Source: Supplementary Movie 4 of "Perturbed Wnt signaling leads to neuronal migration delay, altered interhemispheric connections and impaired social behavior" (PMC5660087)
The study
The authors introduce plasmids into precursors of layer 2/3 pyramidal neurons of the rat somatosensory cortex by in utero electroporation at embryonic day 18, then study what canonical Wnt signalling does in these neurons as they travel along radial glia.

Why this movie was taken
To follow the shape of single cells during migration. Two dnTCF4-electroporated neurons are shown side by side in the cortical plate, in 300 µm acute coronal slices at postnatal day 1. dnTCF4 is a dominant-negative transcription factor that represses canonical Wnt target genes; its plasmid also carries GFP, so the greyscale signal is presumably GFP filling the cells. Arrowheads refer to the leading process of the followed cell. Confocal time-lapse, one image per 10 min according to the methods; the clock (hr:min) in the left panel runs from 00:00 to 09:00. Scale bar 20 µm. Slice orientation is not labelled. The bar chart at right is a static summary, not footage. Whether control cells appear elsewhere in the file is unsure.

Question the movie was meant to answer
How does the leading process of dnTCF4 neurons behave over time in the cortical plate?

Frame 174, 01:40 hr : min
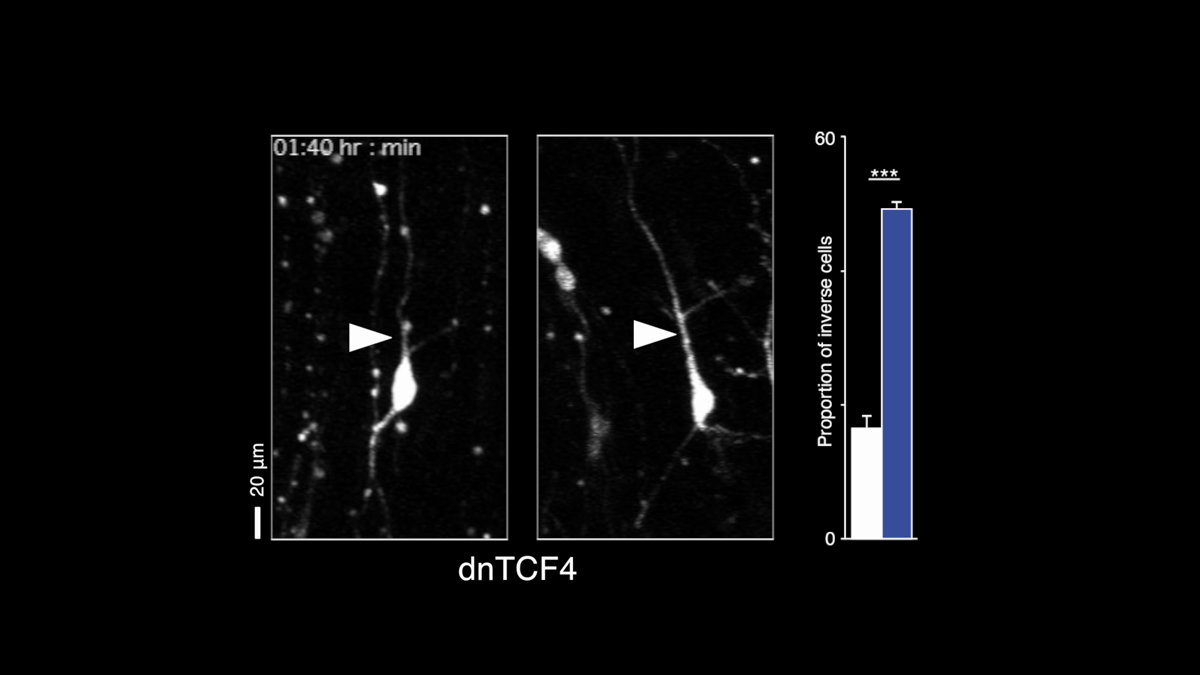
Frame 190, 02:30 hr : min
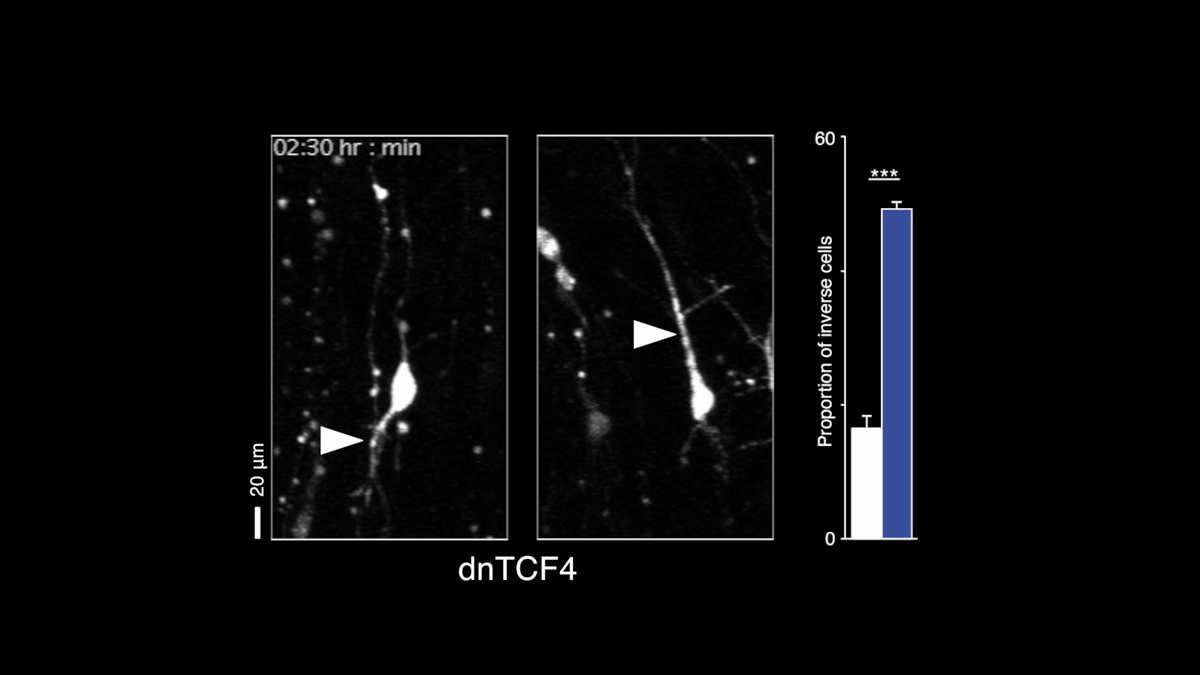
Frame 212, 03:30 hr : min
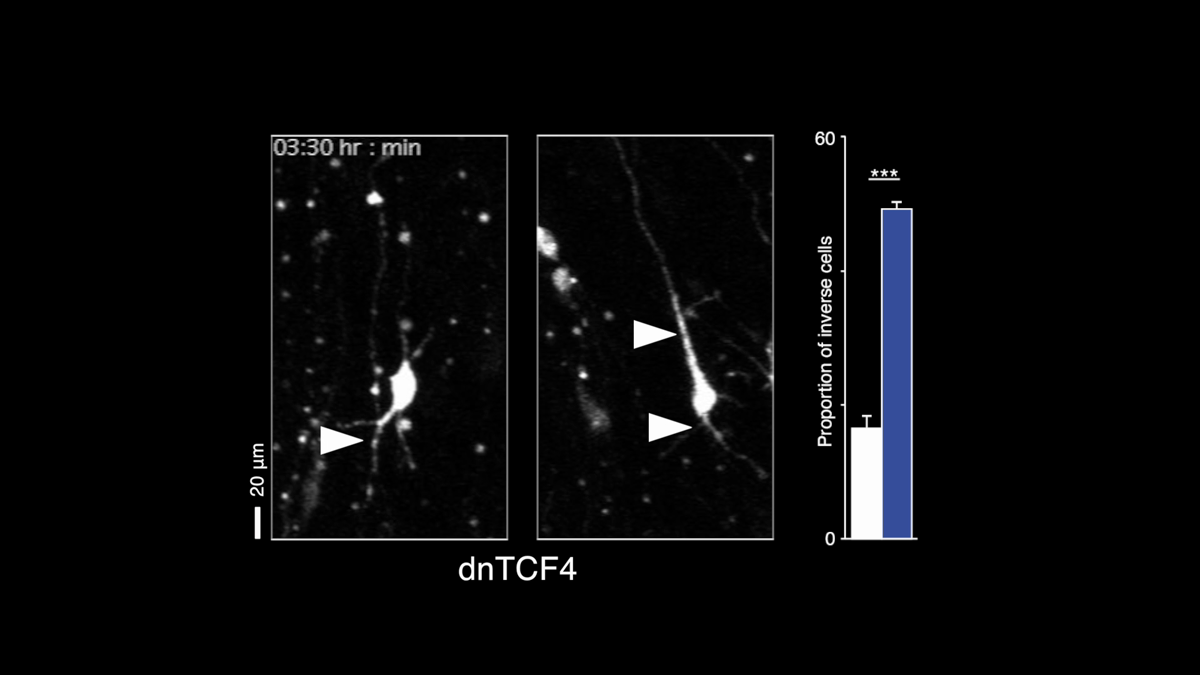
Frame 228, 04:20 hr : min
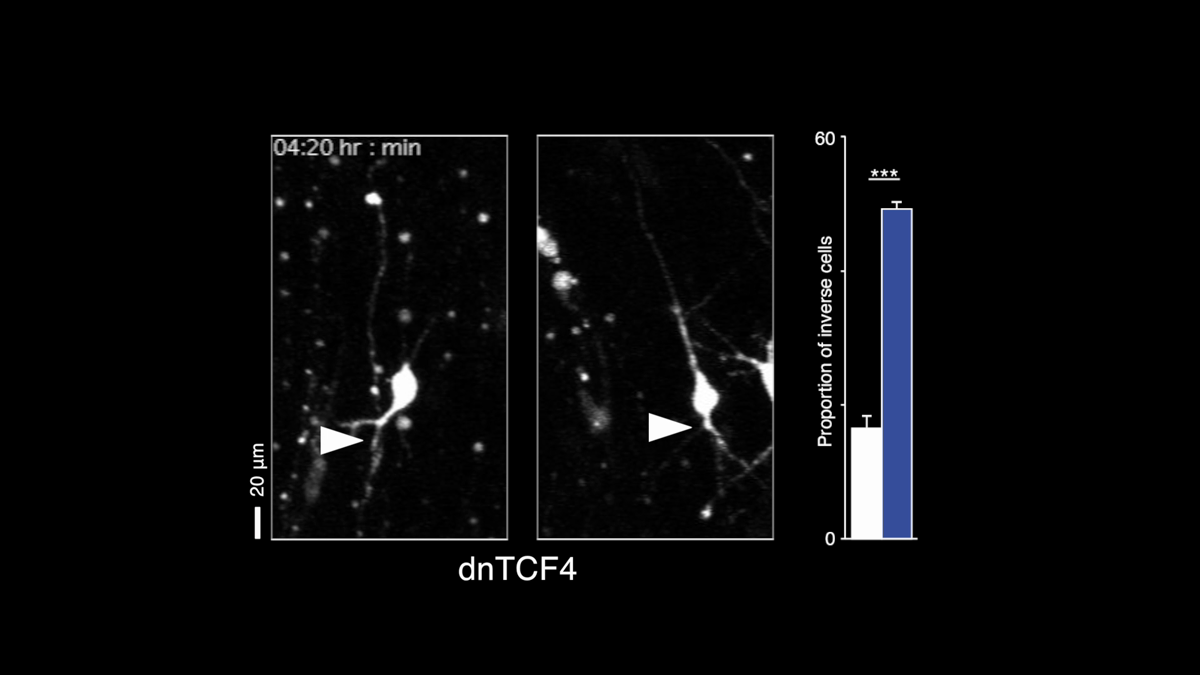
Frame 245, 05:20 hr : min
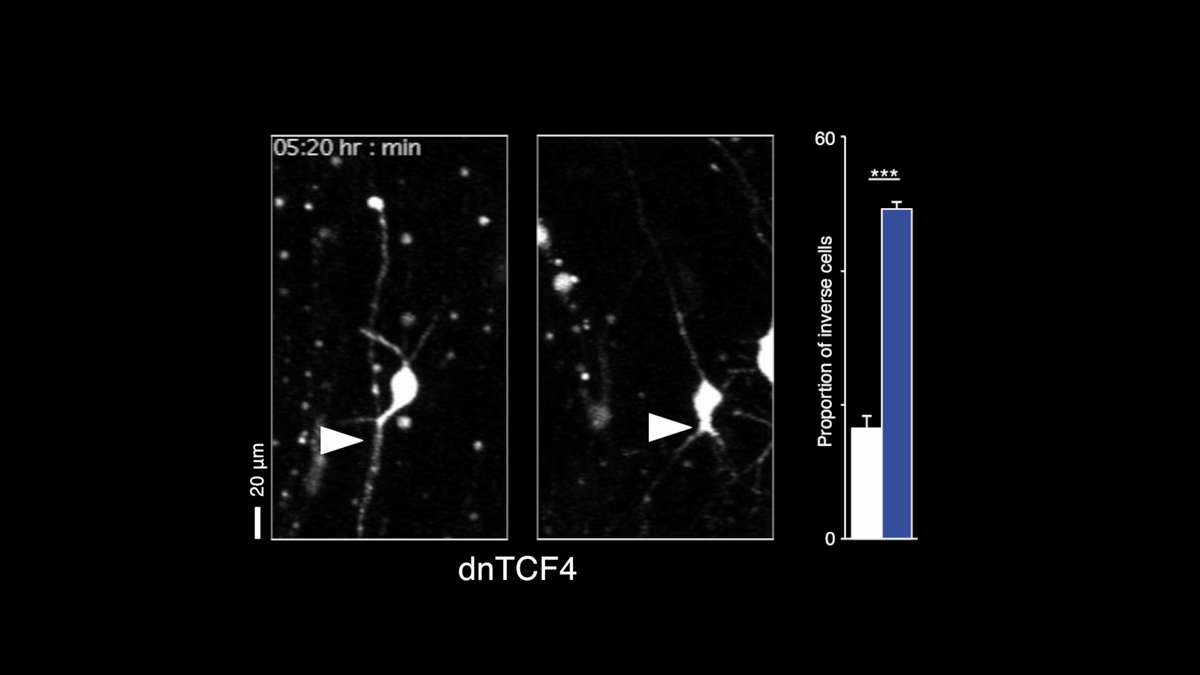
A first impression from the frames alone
The rival process appears before the incumbent fails in every switch. Seen: in the left neuron the opposite process is established by about 00:20-00:50, while the leading process thins clearly only by about 01:40. In the right neuron the new basal process reaches about 50 µm at 03:30, while the old leading process is still thick near the soma, and that process dims by 04:20-04:40. In the left neuron's second switch the old-pole branch is present from about 05:00, but the basal neck fails only near 07:50-08:20, so the two coexist for about three hours. Inference: this order fits losing a contest with a rival (weak suppression of new processes) better than collapse of the leading process followed by replacement. If so, TCF output might act by keeping the opposite pole silent. The background says only that leading-process behaviour was the question, so this order narrows the mechanism. It rests on three switches in two selected cells.

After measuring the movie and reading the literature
Thin opposite process precedes loss of leading process
In three of three polarity switches in two filmed Wnt-inhibited neurons, a thin process was visible at the opposite end before the old main process was lost, but one similar long process also came and went without a switch, so the order does not show that the new process causes the loss.

What cannot be tested comes first: no inverting control cell was filmed, nothing was ablated and glial contact was not labelled, so cause is open.

A neuron climbing a radial glial fibre normally has one thick leading process. The first reader proposed that when Wnt-inhibited neurons flip, the new process always appears before the old one fails, as if the leading process lost a contest.

The movie holds 55 true time points per cell with small shifts and stable background. In 3 of 3 switches, in two cells, a thin process is visible at the opposite pole before the old one is lost. By calibre, the opposite neck reaches its half-value before the incumbent half-falls in 0 of 3.

In the left cell's first switch a faint twig is visible by 00:10, overlapping an existing beaded fibre. The leading process half-falls at 66 min; the basal neck half-rises at 100 min. In the right cell the order is nearer to the reader's: an arm emerges about 03:20, is about 50 µm long at 03:30, and the apical base half-falls at 251 min. In the left cell's second switch an old-pole twig persists from about 04:50 and the exchange is near-simultaneous, 432 and 450 min: about 2.3-2.5 h of coexistence, not three.

One event speaks against a rival being sufficient. In the right cell an earlier basal arm, about 65 µm long, came and went between about 00:50 and 02:20 while the leading process kept its calibre. Its blank-path control failed, so this rests on images and before/after values. One Movie 3 dnTCF4 cell shortens with no opposite process evident by eye.

I favour redistribution of calibre onto a process already present (about 0.5). Against it, a lasting twig precedes incumbent decline in 2 of 3 switches, which a contest predicts, and only one clear failed arm was seen. Leading process instability (0.22) and contest (0.18) remain open. Three events in two selected cells cannot decide.

The paper reports inversion and its frequency and attributes it to weak attachment and instability; I found no order of events, though Fig. 2c shows both poles occupied. The Supplementary Fig. 2 image was not opened, only its legend. In interneurons the same sequence, a new process followed by retraction of the old, is described. What is left is timing in two dnTCF4 pyramidal neurons.

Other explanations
1. Contest with a rival, TCF output silencing the opposite pole (first reader): 0.18. For: twig first in 3 of 3; right-cell arm leads apical decline by 20-50 min. Against: 1 failed arm; switch 1 calibre order; needed test (twig frequency in matched controls, ablation) cannot be run here.
2. Leading process destabilised first, for example by weak glial attachment (authors' reading): 0.22. For: switch 1 calibre order; incumbent half-falls before the opposite neck half-rises in 3 of 3; 1 Movie 3 cell shortens with no evident rival; wider fibre gap in Fig. 2d. Against: right apical process is still thick when the new arm appears; in switch 2 the twig precedes basal loss by over 2 h. Needed test: glial contact during inversion, not filmed.
3. Depth change or overlapping fibres: 0.05. For: left adjacent fibre brightens; switch 1 twig overlaps a fibre. Against: small shifts, stable background, necks visibly form and vanish.
4. Migration ending with dendrite sprouting: 0.05. For: the right cell ends multipolar. Not tested.

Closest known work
Nearest: PMC10695954 (opened). In migrating cortical interneurons new branches form at the soma/swelling, the centrosome selects a new leading process and the former one retracts, including polarity reversals. Same order; differs in cell type, in vitro setting and pathway (ciliary cAMP/cGMP). Left as new: timed calibre exchange in 3 inversions of 2 dnTCF4 pyramidal neurons.
PMC4396449 (opened): review; interneurons invert polarity by the trailing process extending as the new leading process while the older retracts. Same event, other cell type.
PMC11412908 (opened): active PAK3 shortens leading processes and raises interneuron reversals; no order compared in the passages read.
PMC5660087 (source, opened): inversion in dnTCF4 pyramidal neurons; no order found.
PMC5550468 (opened): pyramidal polarity and IGF-1R; nothing on inversion order in the passage read.
PMC4231986, PMC7642122 (abstracts only, not opened).

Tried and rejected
Fixed-box intensities were contaminated by arrowheads and crossing fibres, so ridge measures replaced them. Connected-component reach of the basal pole was unstable; not used. A straight line for the failed SW arm found nothing; a curved path drawn along the visible arm found it, but its 'blank' path crossed a neighbour and read 0.44-0.60 occupancy over the same times, so that control failed. The Movie 3 basal measure had no positive control, so 'no opposite process' there is by eye only. Global dimming rejected: background and reference fibre stable. The old-pole branch box before 02:30 is arrowhead, not signal. My earlier phrase that twigs are 'nearly always present' was not counted and is withdrawn.

